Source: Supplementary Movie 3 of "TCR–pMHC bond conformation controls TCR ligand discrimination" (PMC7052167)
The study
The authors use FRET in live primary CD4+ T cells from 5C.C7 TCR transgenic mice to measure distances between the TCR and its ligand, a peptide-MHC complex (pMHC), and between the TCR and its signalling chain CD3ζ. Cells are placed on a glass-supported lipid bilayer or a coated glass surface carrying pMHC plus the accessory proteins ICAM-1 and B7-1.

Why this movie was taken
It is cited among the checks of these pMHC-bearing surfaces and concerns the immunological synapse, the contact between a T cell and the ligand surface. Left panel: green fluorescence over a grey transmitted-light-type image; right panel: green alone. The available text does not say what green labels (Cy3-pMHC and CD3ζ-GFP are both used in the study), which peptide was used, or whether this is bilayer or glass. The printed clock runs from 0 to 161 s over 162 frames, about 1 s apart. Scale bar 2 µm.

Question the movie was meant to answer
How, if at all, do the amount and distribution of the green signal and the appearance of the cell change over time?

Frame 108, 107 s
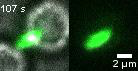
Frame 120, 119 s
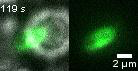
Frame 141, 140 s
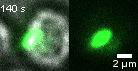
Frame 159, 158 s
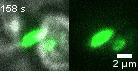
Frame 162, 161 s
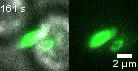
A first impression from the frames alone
Much of the labelled cluster comes to lie outside the visible cell outline: tail, or material left on the surface?. Seen: one end tapers past the cell edge at 96-107 s, the cluster is drawn back along the flank by 140 s, and it projects mostly outside by 156-161 s. No cell outline is visible around the projecting part, although its summed signal is nearly unchanged. Known: T cells can form uropods, and can shed TCR-bearing vesicles at the synapse centre. Inference: the projection could be a thin membrane tail still joined to the cell, or ligand-bound receptor material starting to be left on the substrate. The reversals favour a continuing connection, but full detachment is never shown.

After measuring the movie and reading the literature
T cell body shifts off its synaptic cluster
In the one T cell filmed, the bright patch formed at its contact with an artificial surface stays nearly in place while the cell body shifts several micrometres sideways, comes partly back and shifts again, so that most of the patch ends outside the visible cell edge, apparently still joined to it.

Untested first: no membrane dye, contact image or z-stack exists here, so whether the projecting cluster is covered by cell membrane cannot be shown. The evidence is one cell in one movie, with two outward excursions and one return.

A T cell meeting its ligand on an artificial membrane normally gathers bound receptors into a compact cluster beneath its centre. Here that cluster forms, and the body then shifts off it.

The observation holds. With a 0.4 µm allowance for the cell edge, none of the cluster signal lies outside in frames 61-72, 42% in 97-118, 9% in 127-132 and 74% in 155-162; a 0.8 µm margin leaves 56% at the end. The ring fit was size-constrained and visibly misses a flattened flank near frame 143, so exact shares are approximate. Misregistration is about one pixel.

Mainly the cell moves: its ring centre travels about 4.5 µm, the cluster about 0.9 µm, with no step-by-step coupling. The cluster is not perfectly fixed, however, and drifts slowly with the cell in x (r 0.78, slope 0.19). It lengthens with distance (rho 0.69) and points at the cell in 73-118, but not at the end, where the axis is 52° off. Area is steady; summed signal is roughly so apart from dim, probably defocused frames, and saturation makes it a weak test.

The first reader saw no cell structure around the projection. Averaged over frames 155-162, a bright strand continuous with the cell edge overlaps the cluster's inner half; the outer micrometre shows none. This favours a continuing link, but a fold of the flank is possible. The ring probably marks the equator, so tilt exaggerates the effect. Centre separation, 3.45 µm, exceeds the fitted radius of about 2.9 µm, which argues against tilt alone, though that radius was partly imposed. Release is not excluded: a cell may return over material it left. Crawling, flow and wobble cannot be separated.

The paper's Figs 1 and 4 show compact clusters on bilayers, so a bilayer is likely; the label is undecided. Other cluster movies lack a cell outline. The text read does not discuss the event; supplements were unavailable.

T cells in kinapse are known to leave TCR-bearing particles behind on pMHC/ICAM-1 bilayers, and synapses break symmetry before motility. What remains new is narrow: one large, visibly undiminished cluster staying near its place while one cell's body leaves, returns and leaves again.

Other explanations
1) Projection or height effect as sole cause, about 0.25: the ring is probably the cell's equator, above the contact, so a tilted body makes an attached footprint look outside. For: round unspread cell, single plane, dim diffuse green in frames 93, 120, 134. Against: 0.56 outside at a 0.8 µm margin, and centre-to-centre distance 3.45 µm beyond the roughly 2.9 µm ring radius; but that radius was partly set by the fit penalty, so this is not decisive.
2) Material already released on the surface, about 0.15. For: nearly stationary, outer part without visible membrane, axis not pointing at the cell at the end; deposition is known. Against: strand, stretch towards the cell in 73-118, detachment never seen. The return alone does not exclude it, since a cell can move back over deposited material.
3) Misregistration or stage drift, under 0.03: about 1 px offset; drift would move both together.
4) Uropod of an ordinarily crawling cell: a subtype of the best explanation, not separable here; no stable front is seen and the movement reverses.

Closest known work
Nearest opened: PMC6128830 (passages). OT-II CD4 T cells on pMHC/ICAM-1 bilayers release TCR+ microvillar particles behind them, more in kinapse than synapse; elongated microvillar tails on dendritic cells. Same: ligand surface, TCR material trailing the body, tail-like link. Differs: many particles (20-500 nm, some rods of microns), actual release shown. Left as new: only that one large cluster (about 5.7 µm²), not visibly reduced, stays near its place while the body leaves and returns, seen in 1 cell.
PMC7049817 (passages): synapse symmetry breaking and return to motility, 5 to 20 min; slower, cytoskeletal readout.
PMC5775504 (passages): synapse against kinapse modes; no such cluster in passages read.
PMC7614748 (passages): CTL shed CD3ζ ectosomes at the synapse; detachment rises with signal strength; cell-cell conjugates, nanoscale.
PMC3421155 (passages): symmetry breaking and motility after myosin IIA knockdown.
Not opened (abstract only): PMC6748831, PMC9963302. PMC3949170 was not in the open collection, so a trailing-cluster description there is not excluded.

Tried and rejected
Misregistration: about 1 px. Duplicate frames: none adjacent. Cluster pulled step by step: no correlation at 1 s, although a slow positional relation exists in x. Whole-frame drift: displacements differ about five-fold. Centroids in a check for frames 160 and 162 merged the second green spot with the cluster; a separated mask replaced them. Not done: unconstrained outline tracing, frame-by-frame strand count, tracking of neighbouring cells (so flow is not excluded). The small green ring inside the cell at 142-161 s was not pursued.

